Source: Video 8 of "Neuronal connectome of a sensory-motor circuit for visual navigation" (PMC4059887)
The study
The authors use serial-section electron microscopy to trace the neurons downstream of the four pigmented eyes (two on each side of the head) in larvae of the marine annelid Platynereis dumerilii, and use light stimulation and laser ablation of eyes to test what the eyes do in the larva's behaviour.

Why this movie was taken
It is a direct test of what the eyes control. Larvae about 3 days old, with no eye ablation mentioned, are held between a slide and a coverslip in seawater. They are seen in grey by transmitted light (DIC, 635 nm laser). A 488 nm laser is directed at a small circular region over the eyes of one body side; green is the reflected stimulus light, so it shows where and when light is delivered and is not a fluorescent reporter. Two panels, left and right, show two recordings side by side. Frames are 0.43 s apart; no clock is printed. Scale bar 50 µm.

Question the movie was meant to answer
What, if anything, does the larva's body do when only the eyes on one side are lit, and how does this relate to the lit side in each panel?

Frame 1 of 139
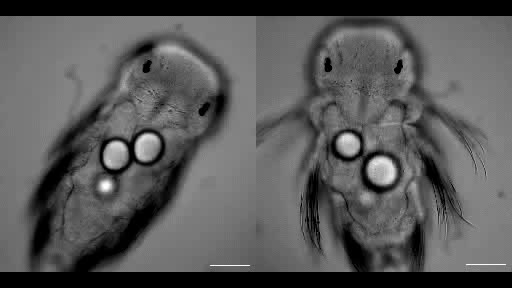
These are two three-day-old *Platynereis* larvae, whose eyes are wired to the muscles that steer them. Each dark spot on either side of the head is the screening pigment of that side's two closely set eyes. The pigment shades the photoreceptors, so each eye sees light mainly from its own side. The circuit traced in this study runs from photoreceptors through brain interneurons to motor neurons that drive the longitudinal muscles of the trunk. Contracting those muscles on one flank shortens it and bends the body, turning the larva as it swims by ciliary beating. The segmented trunk carries chaetae along both flanks, and the large refractile spheres in its middle are lipid droplets, the yolk-derived food store.

The experiment asks whether lighting one side's eyes is enough to bend the body, and toward which side. The 635 nm imaging light is probably seen poorly by the eyes, whereas 488 nm should excite them strongly.

No stimulus light is on either head yet, so this is the unstimulated baseline. The right larva lies straight and nearly symmetric, with chaetae splayed on both sides; the left larva lies obliquely, its trunk also close to straight and its chaetae held along the body. Neither flank is obviously shortened, so there is no sign of strong one-sided contraction.

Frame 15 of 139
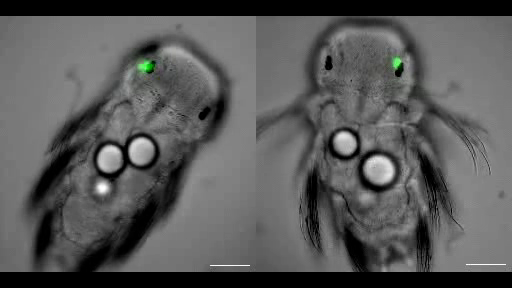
The stimulus has now reached one pair of eyes in each larva, and within about a second of light onset the right larva makes a small postural change. Its 488 nm spot appears by frame 13. By frame 15 the eyes on the lit side sit slightly closer to the trunk, the opposite eyes slightly further forward, tilting the eye line by about five degrees, and the lipid droplets have shifted toward the unlit flank. Together these suggest a slight bend with its concave side toward the light, probably as longitudinal muscles on the lit flank begin to shorten. That delay leaves ample time for phototransduction and a few synapses, but the movement is small and needs to persist to count as a response.

The left larva is lit one frame later, at frame 14. Its droplets and chaetae had shifted slightly during the first seconds of darkness, so it can move spontaneously, but it had almost settled before the light came. By frame 15 its head has turned about five degrees toward the unlit side. The timing fits a response to light, although one movement cannot yet exclude coincidence.

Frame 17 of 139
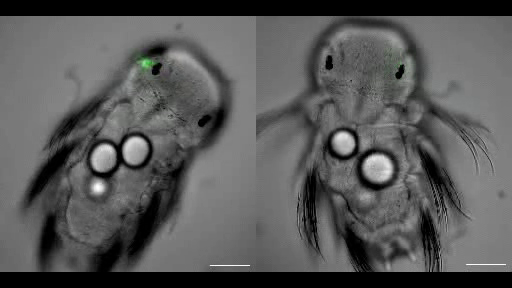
The two larvae are now bending in opposite directions relative to their lit eyes. In the left larva, the head swings about ten degrees further toward the unlit side in under a second, while the lipid droplets shift toward the lit flank. Creases appear along the unlit flank just behind the head, so that flank is becoming the concave side. This is probably contraction of the longitudinal muscles opposite the light, and it strengthens the earlier hint of a head tilt. The turn carries the lit eyes partly out of the spot. Spontaneous movement is still possible in this animal, but the bend grows steadily under illumination.

The right larva holds and slightly deepens its small bend toward the light: its lit eyes edge back toward the trunk and fine folds form in the lit flank, supporting same-side contraction. Reflected light there has almost vanished, which may reflect less light delivered or simply a changed reflecting surface.

One eye pair may thus be able to recruit either flank, perhaps depending on the larva's phototactic state.

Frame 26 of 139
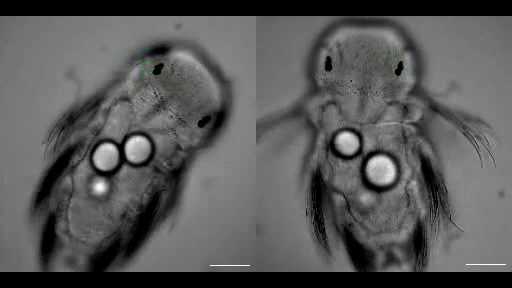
The right larva is releasing its bend as the stimulus ends, which strengthens the case that light drove it. While its eyes remain lit through frame 21, the bend toward the light holds; as the spot fades and disappears by frame 25, the two eye pairs come back closer to level. The lipid droplets also shift back toward the lit flank, and the folds there smooth out, as expected if its longitudinal muscles are relaxing. The release is gradual and still incomplete at frame 26, so muscle drive probably declines over a second or so, helped by elastic recoil of the body.

The left larva keeps its head turned away from the lit eyes for almost the whole interval, suggesting sustained contraction of the opposite flank rather than a brief twitch. Its droplets drift only slightly back and the unlit flank's creases soften, perhaps early trunk relaxation. The spot is faint at frame 26, but reflection flickers: the right larva's earlier dimming at frame 17 was likewise temporary.

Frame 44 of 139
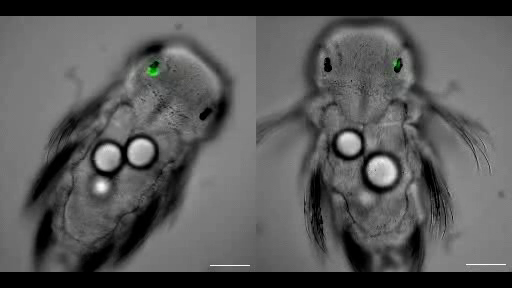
Both larvae turn back once the stimulus is gone and then hold nearly still in the dark, so each bend behaves like a reversible response to light rather than drifting posture. In the left larva the spot stays faint through frame 29 and has all but vanished by frame 32. The head swings about six degrees back toward the formerly lit side by frame 29 and eases further more slowly, while the unlit flank's creases open out and the droplets shift toward that flank. This is what relaxation of longitudinal muscles opposite the light would produce, with elastic recoil re-extending the flank. The return is incomplete: the head settles about five degrees short of its pre-stimulus direction, so some muscle tone or a new resting posture persists. The right larva's eye pairs are almost level by frame 32 and reach their starting alignment over the next seconds.

Neither larva bends noticeably over the next four seconds of darkness, making spontaneous movement a weaker explanation. By frame 44 the same eye pair in each larva is lit again, before any clear new bend, setting up a repeat test of the opposite turning directions.

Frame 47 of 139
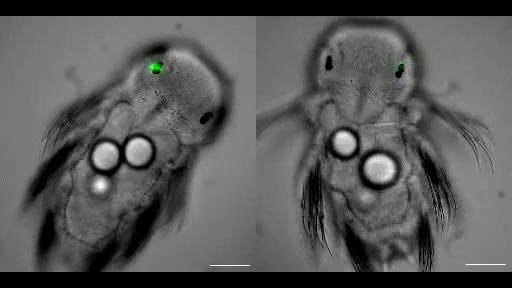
Relighting the same eyes makes both larvae bend again, each in its earlier direction, so light driving the turn is now much more convincing than spontaneous movement. In the right larva, little changes at frame 45. By frame 46 the lit eyes have been pulled back toward the trunk and the unlit pair has edged forward, while the lipid droplets shift toward the unlit flank. Folds gather in the lit flank behind the head by frame 47, and the hind trunk also swings toward that side. The body is thus forming a shallow C, probably because longitudinal muscles shorten along several segments of the lit flank.

The left larva again turns its head away from the light, by about seven degrees, as creases return in the unlit flank and its chaetae shift. Opposite-side muscles are probably contracting. The fixed direction within each animal could be a stable sign, perhaps positive phototaxis in the right larva and negative in the left. Because the same eyes were lit both times, a larva that simply favours one flank would look the same.

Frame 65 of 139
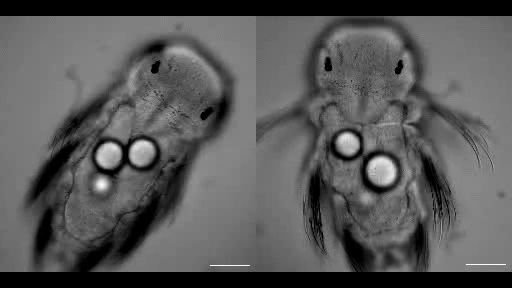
The second trial ends like the first: both larvae hold their bends under the light, then straighten as it fades. The right larva is bent most between frames 50 and 54, when folds gather along the lit flank at mid-trunk, and its lit eyes stay drawn back through frame 56. This fits a sustained motor drive to its longitudinal muscles rather than a single twitch. Its eye pairs approach level by frame 59 and the trunk is nearly straight by frame 62, as the folds smooth out and the droplets return toward the lit flank. Faint reflection lingers there to about frame 60, leaving its exact stimulus end uncertain.

The left larva's spot dwindles by frame 54, yet its head turns about three degrees further away at frame 55 before letting go. By frame 59 the unlit eyes have moved forward and the creases are opening, so the opposite flank is probably relaxing and recoiling, with a lag of roughly a second.

Both remain nearly still in the dark through frame 65. Repeated holding and release argue that light sets the contraction. The unchanged direction could reflect the larva's state or a preferred flank, since the same eyes were lit in both trials.

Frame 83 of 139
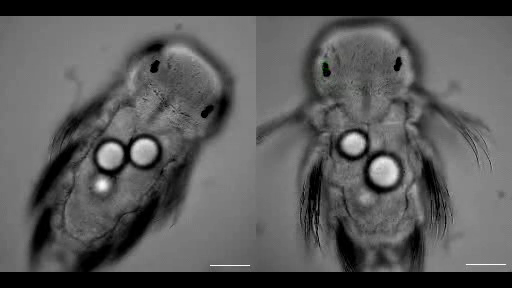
The right larva now has its opposite eyes lit, the pair that stayed dark in the first two trials, and its bend reverses with them. Through frame 80 its eye pairs stay nearly level and its droplets drift only slightly, so its motor circuit seems to hold the two flanks in balance without 488 nm stimulation. The spot appears on the new side by frame 82. By frame 83 the newly lit eyes are pulled back toward the trunk, the other pair moves forward, the head has turned about five degrees and the droplets shift toward the now unlit flank. Longitudinal muscles on the newly lit flank are probably shortening. The larva again turns toward the light, so it is not simply favouring one flank: each eye pair can recruit muscles of its own side.

The left larva shows no spot yet and only a slight postural drift, with no comparable turn. Its stillness serves as a simultaneous dark comparison, although its own response cannot be tested again until its eyes are lit.

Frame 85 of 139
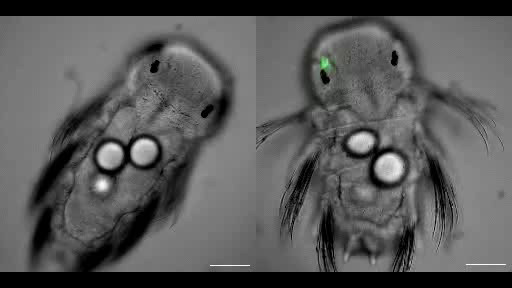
The right larva's third bend now deepens into a whole-body contraction on the lit side, which shows that the drive reaches well beyond the neck. In under a second, the line joining its eye pairs turns roughly a further ten degrees toward the light, faster in the first half of the interval than in the second. Creases gather in the lit flank behind the head, and the hind trunk swings toward that side and draws forward, bringing the tail tip with its paired cirri into view. Longitudinal muscles in several segments are probably shortening together. The front lipid droplet is squeezed into an oval, flattened along the body axis, as expected if contraction compresses the surrounding tissue. The lit flank's chaetae swing outward, perhaps carried by the bending body wall.

The turn pulls the eyes backward partly out of the spot, so the stronger reflection need not mean stronger stimulation. The left larva, still unlit, holds its posture.

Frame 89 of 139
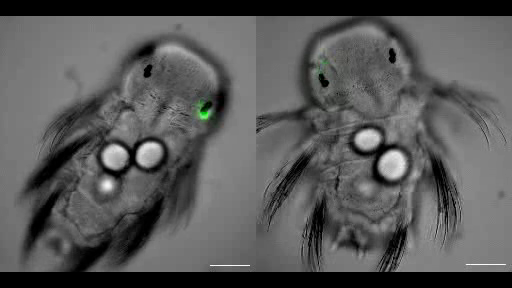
The left larva's opposite eyes are now lit for the first time, and its turn reverses too, so it still bends away from the light. A larva that simply favoured one flank would not do this. Its eyes are lit by frame 86 while its head is unmoved and only hind chaetae stir. By frame 87 chaetae shift on both flanks and the hind trunk moves; the head then turns about seven degrees, mostly between frames 87 and 89. The droplets move toward the newly lit flank and creases form behind the head on the now unlit side, so longitudinal muscles there are probably shortening. Because this animal held still until its own eyes were lit, spontaneous movement is now a poor explanation.

The right larva stays bent toward its lit eyes, but not rigidly: the head turns further at frame 86, eases back, then turns again by frame 89. The lit flank's chaetae swing outward with each surge. This suggests fluctuating motor drive added to a sustained contraction. The reflection fades by frame 89, perhaps partly because the eyes have moved backward out of the spot.

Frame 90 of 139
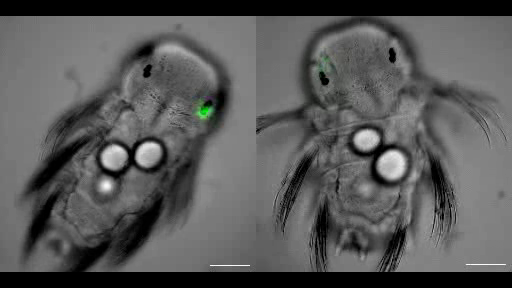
The right larva partly releases its latest surge while keeping most of its bend, so the motor drive seems to be fluctuating around a sustained contraction. Within one frame, the lit flank's mid-trunk chaetae swing back toward the body by roughly ten degrees or more, and those opposite fold in slightly too. The tail tip and hind gut margin slide a little backward while the front droplets barely move, so the hind trunk is probably lengthening as its longitudinal muscles ease. The eye line hardly turns back, so the head's bend toward the light holds even as the trunk relaxes. Faint reflection still marks the lit side, so this easing need not mean that the stimulus has ended. Because chaetae fold in on both flanks, bending alone does not explain their motion; parapodial muscles may contribute.

The left larva, still lit, keeps its head turned away from the light without a clear further turn.

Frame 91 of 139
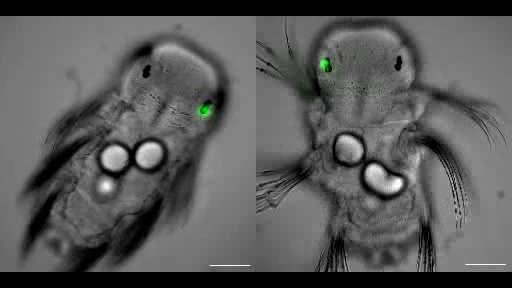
The right larva abruptly abandons its bend toward the light within one frame, although its eyes are still lit. The two eye pairs return almost level, the droplets shift toward the lit flank, and the hind trunk swings to the unlit side, leaving the body nearly straight. This is much faster than the earlier releases, so passive recoil alone is unlikely; longitudinal muscles of the unlit flank are probably contracting too.

Parapodial muscles appear to join in. The lit flank's chaetae sweep outward and forward, while the mid-trunk parapodium opposite is drawn inward and its chaetae arch out. The rear droplet becomes kidney-shaped, its dent facing that parapodium, probably because the retracting chaetal base or its muscles press into it. This may be a separate locomotor or startle-like action overriding the visual turn.

The reflection brightens as the eyes swing forward, supporting the idea that bending had carried them out of the spot. The left larva, still lit, holds its turn away.

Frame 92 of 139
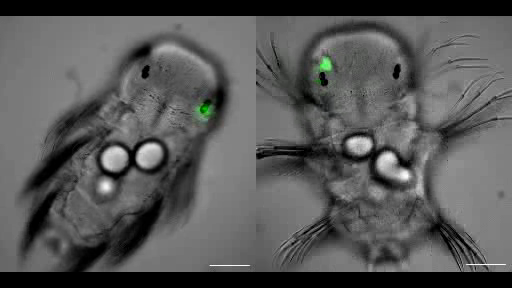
The right larva now contracts along its whole length and throws out its chaetae on both sides, which favours the startle-like reading of the last frame over a simple counter-turn. Within one frame the head's eyes move back and the tail moves forward, so longitudinal muscles on both flanks are probably shortening together. The front droplet flattens along the body axis. On the unlit side the mid-trunk chaetae swing from trailing backward to pointing forward and fan out, while the hind chaetae splay outward on both sides, probably through coordinated parapodial muscles. In other work, startled *Platynereis* larvae contract the body and raise the parapodia of all segments on both sides almost at once (PMC6294549). Here the formerly trailing chaetae of the unlit flank rise a frame after those of the lit flank, so this is not a textbook startle, and its trigger is unknown.

The lit eyes are drawn back further than the opposite pair, so some turning drive toward the light may persist, although they now lie largely behind the spot. The rear droplet's dent remains and still faces the base of the unlit mid-trunk parapodium, whose inner end probably keeps pressing on it.

The left larva, still lit, turns a degree or two further away.

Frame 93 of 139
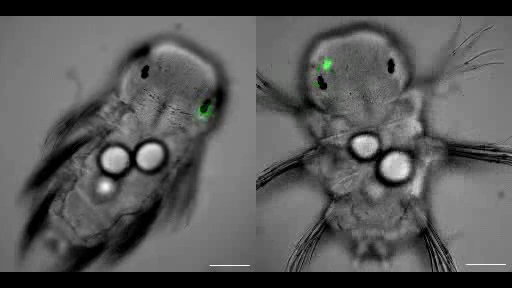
The right larva drops its chaetal display and turns back toward its lit eyes, so the startle-like action only briefly masked the visual response. Within one frame the lit eyes move back and the opposite pair forward, turning the head roughly seven degrees, while the droplets shift toward the unlit flank. Longitudinal muscles on the lit flank are probably dominating again. The tail stays drawn forward, so the trunk has not simply relaxed to full length.

The mid-trunk chaetae sweep backward on both flanks and the hind chaetae fold in, a fast coordinated motion resembling a parapodial recovery stroke. On the unlit side the mid-trunk parapodium now bulges outward, and the rear droplet springs back to round, as expected of a fluid droplet freed from a load. This supports the idea that the retracted parapodium was pressing on it.

The left larva, still lit, holds its turn away.

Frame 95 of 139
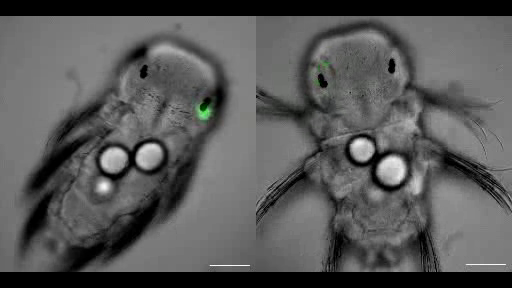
The right larva is coming out of its startle-like contraction while keeping its head turned toward the lit eyes, so the two actions now separate. Over two frames the trunk lengthens: the tail slides backward, the front droplet rounds up as the tissue stops squeezing it, and both large droplets move rearward. Longitudinal muscles on both flanks are probably relaxing. The eye line barely changes, so a smaller lit-side drive probably still holds the head.

The chaetae finish most of their backward sweep on both flanks. On the unlit side the mid-trunk bundle does most of its swing in the first frame, while the anterior bundle keeps moving into the second and the hind bundles fold in nearly parallel to the trunk. Parapodial muscles are probably returning them to their trailing posture. The reflection dims although the eyes hardly move, so their retreat from the spot does not explain this drop.

The left larva, still lit, is not quite holding still: its turn away has crept about six degrees further since frame 89, and its lit-flank chaetae now fold in against the trunk. Its opposite-side muscles are probably still building tension under continued light.

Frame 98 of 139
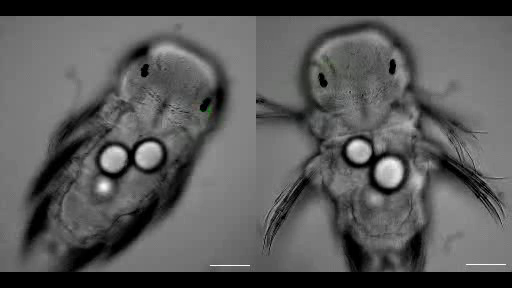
The right larva is settling out of its startle-like contraction and starting to ease its turn, as its stimulus reflection fades to a trace. The hind gut moves further backward as the trunk lengthens, and both large droplets drift a few micrometres toward the lit flank. The eye pairs come only a degree or two closer to level, so the head still points partly toward the light. Longitudinal muscles on the lit flank are probably relaxing gradually, as after the earlier trials, unlike the abrupt reversal at frame 91.

The chaetae continue to fold backward on both flanks, more slowly after frame 96 but without stopping. On the unlit side the anterior bundle moves most, closing toward the mid-trunk one. This slowing suggests parapodia easing back to rest rather than beginning another stroke.

The left larva keeps its head turned away while its spot stays strong through frame 97, then nearly vanishes at frame 98. Its head has already moved about a degree back by then, so release may be starting within half a second of the light's fall.

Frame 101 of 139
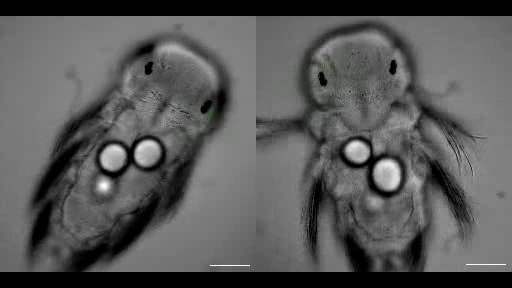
The left larva now releases its third turn as soon as its light is gone, so its response has ended the same way after stimulation of either side. Its head swings back toward the formerly lit side steadily, by about four to five degrees over these three frames, rather than in a single step. The unlit eyes move forward, as expected if longitudinal muscles on that flank are relaxing. A trace of reflection remains, so the exact stimulus end is uncertain.

The right larva is still easing its turn: its eyes come about one degree closer to level and its droplets drift toward the lit flank. Its mid-trunk chaetae, which had slowed, fold in faster again, on the lit flank from frame 99 and on the unlit flank mostly after it, so that slowing was a pause rather than the end of recovery. On the unlit side the chaetal base is drawn inward and the rear droplet narrows slightly. Parapodial muscles are probably retracting the limb against the trunk, while the anterior bundle hardly moves.

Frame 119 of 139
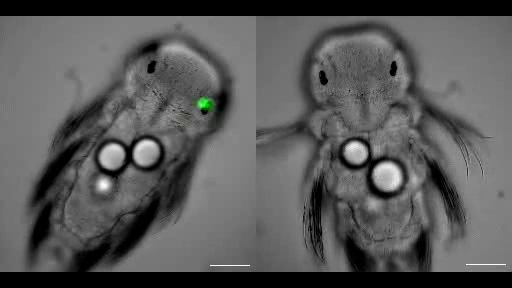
Both larvae return to a quiet resting posture in the dark, and the left larva's eyes are then lit for a fourth test. Its head moves another two to three degrees back toward the formerly lit side, mostly by about frame 107, then holds still. It now points within a degree or so of its direction before the first stimulus, so its trunk muscles are probably near resting balance and the offset left by the first two turns is gone. A trace of reflection at frame 116 becomes a strong spot from frame 117. No clear turn has begun, so this posture is the baseline for the coming response.

The right larva stays unlit, and its head comes about two degrees closer to level before stopping. Its lit-side eyes remain behind the opposite pair, a tilt of about seven degrees, suggesting weak residual contraction or a shifted resting posture after the startle-like action.

Its mid-trunk chaetae fold in on both flanks by frame 104, stay close, then drift slowly outward from about frame 113. Parapodial muscles are probably relaxing after that retraction. The rear droplet rounds up by about frame 110, before this outward drift, so pressure from the parapodium may ease before the chaetae visibly spread.

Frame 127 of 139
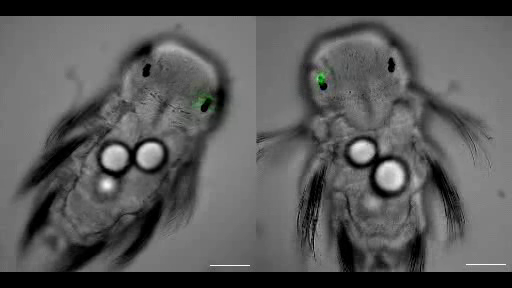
Both larvae turn for a fourth time, the left away from its lit eyes and the right toward them, so the right larva's startle-like action did not reset which flank its eyes recruit. In the left larva the unlit-side chaetae begin swinging outward by about frame 123, and most of its six-degree head turn away from the light comes between frames 123 and 126. Creases return behind the head on the unlit flank and the droplets move toward the lit one, so opposite-side longitudinal muscles are probably shortening.

The right larva's eyes are lit by frame 122, and its turn toward them creeps by about three degrees before a larger step between frames 126 and 127. The front droplet shifts toward the unlit flank and the hind trunk draws slightly forward, so lit-side muscles are probably contracting over several segments.

The clear turns come two to three seconds after each spot appears, later than in the third trial. Adaptation, fatigue or weaker illumination could explain this; one slower trial cannot distinguish them.

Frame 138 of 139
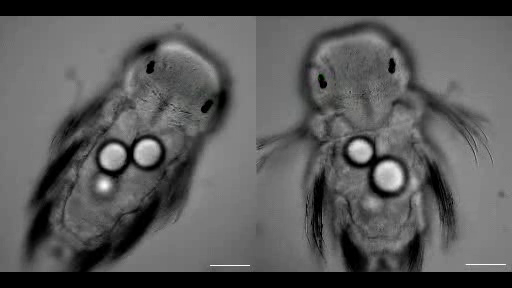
The fourth turns also give way as the stimulus fades, so each larva's bend keeps tracking light to its eyes. In the left larva, the spot dwindles to a trace by about frame 129, yet the turn away first deepens by about four degrees, with the unlit flank's chaetae pushed furthest out at that frame. These chaetae then fold quickly toward the trunk, and the head swings back about eight degrees, mostly by frame 131, then settles. Opposite-side longitudinal muscles are probably relaxing, with parapodial muscles drawing the limbs in.

The right larva's turn eases by a few degrees around frame 131, as its reflection dims briefly, and deepens again to its maximum by frame 135 after the spot brightens. This would fit muscle drive that follows the light within a second, though one dip could also be spontaneous. As the spot then fades, its lit eyes move forward, the head comes back about five degrees and the chaetae fold in on both flanks, so release is well under way.

Across four trials, whichever side is lit, one larva recruits muscles on the same side and the other larva on the opposite side. Positive versus negative phototaxis could explain this, but no larva is seen switching sign.

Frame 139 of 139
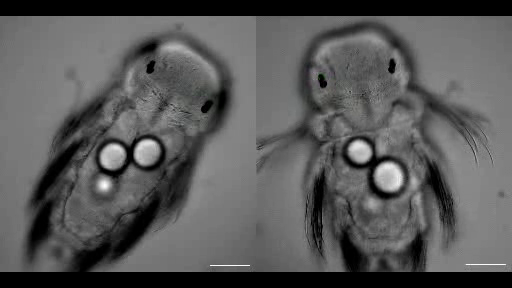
Neither larva changes posture much over this last 0.43 s, so the movie ends with the right larva's fourth release incomplete. Its lit-side eyes still lie behind the opposite pair, a tilt of about twelve degrees, and its head and droplets hold their positions to within about a micrometre. Its chaetae, which had been folding in, are also nearly still apart from a small shift of the hind bundle on the unlit flank. Longitudinal muscles on the formerly lit flank probably keep some tone. Part of that tilt may be the offset that remained after the startle-like action rather than continuing visual drive, and without a longer dark period the two cannot be separated.

The left larva stays in the posture it reached after its own release, with no rebound toward the formerly lit side, which suggests that its flanks are near resting balance.

The movie therefore shows that one-sided light controls body bending, with a consistent direction relative to the lit eyes in each animal. It does not show what sets that direction.

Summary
Each *Platynereis* larva uses its eyes to steer. From the study's wiring, photoreceptors drive brain interneurons, then motor neurons of the trunk's longitudinal muscles, and shortening one flank bends the body. The cells are not visible here; muscle action is inferred from eye-line tilt, flank creases and displaced lipid droplets.

After about 5 s of darkness, 488 nm light on one side's eyes bent both larvae in four trials, starting near 5, 18, 35–37 and 50–52 s. Bends developed about 0.5–3 s after onset, usually held or deepened during illumination, and relaxed over seconds as the spot faded. The left larva always turned away from the lit eyes, the right larva toward them.

The lit side was switched between the second and third trials in both larvae. The bends reversed accordingly, so neither animal was simply favouring one flank. At 38.7–39.6 s the right larva interrupted its turn with a startle-like contraction. At 59 s the left larva was near rest; the right remained tilted.

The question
Lighting one side's eyes bends the head and trunk: away from the lit side in the left panel, toward it in the right. The movie answers this clearly for these two larvae. Frame 1 is the baseline; frame 47 shows opposite responses; frame 90 shows the other eyes lit and both bends reversed. Frames 25–32, 57–62 and 98–101 show release, and frames 83–86 show the left larva's head still until its own light arrives. In another recording of this study (Video 12), calcium in the dorsal longitudinal muscle opposite the lit eyes rises within about a second of light and decays over seconds, as the left larva's turns would require.

It answers only partly why the direction differs. Positive and negative phototaxis fit, but neither larva changes sign. Without ablated eyes or an off-eye spot, scattered light reaching other photoreceptors is not excluded; unpigmented brain photoreceptors also respond to 488 nm (PMC6019069). Confined bending is also not free steering.

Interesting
1. The right larva shortened its trunk and threw out its chaetae (frames 91–93), then resumed its turn. A startle circuit may briefly override visual steering. The event is clear and its trigger unknown. Its startle identity is uncertain: the lit flank's chaetae rose a frame before the other side's, whereas vibration startles raise both sides together (PMC6294549). Test: repeat with and without light and with vibration, imaging motor-neuron calcium.

2. Past turns left a trace. The left larva's head stayed about five degrees turned after trials 1 and 2, until the opposite eyes were lit. The right larva's eye line tilted about 6° in frame 47 but about 18° with the opposite eyes lit (frame 90), and was still tilted 7° after some 9 s of darkness. Persistent motor tone, lateral bias or stronger illumination could explain this. I am confident of the tilt, not its cause. Test: randomise sides at matched intensity with long dark intervals.

3. Bending carried the lit eyes some 10–20 µm from the spot centre (frames 17, 85, 90), so each turn may alter its own input and produce the fluctuations at frames 86–90. The displacement is visible; the feedback is speculative, because reflection also flickers when the eyes are still. Test: compare a fixed spot with one that tracks the eyes.

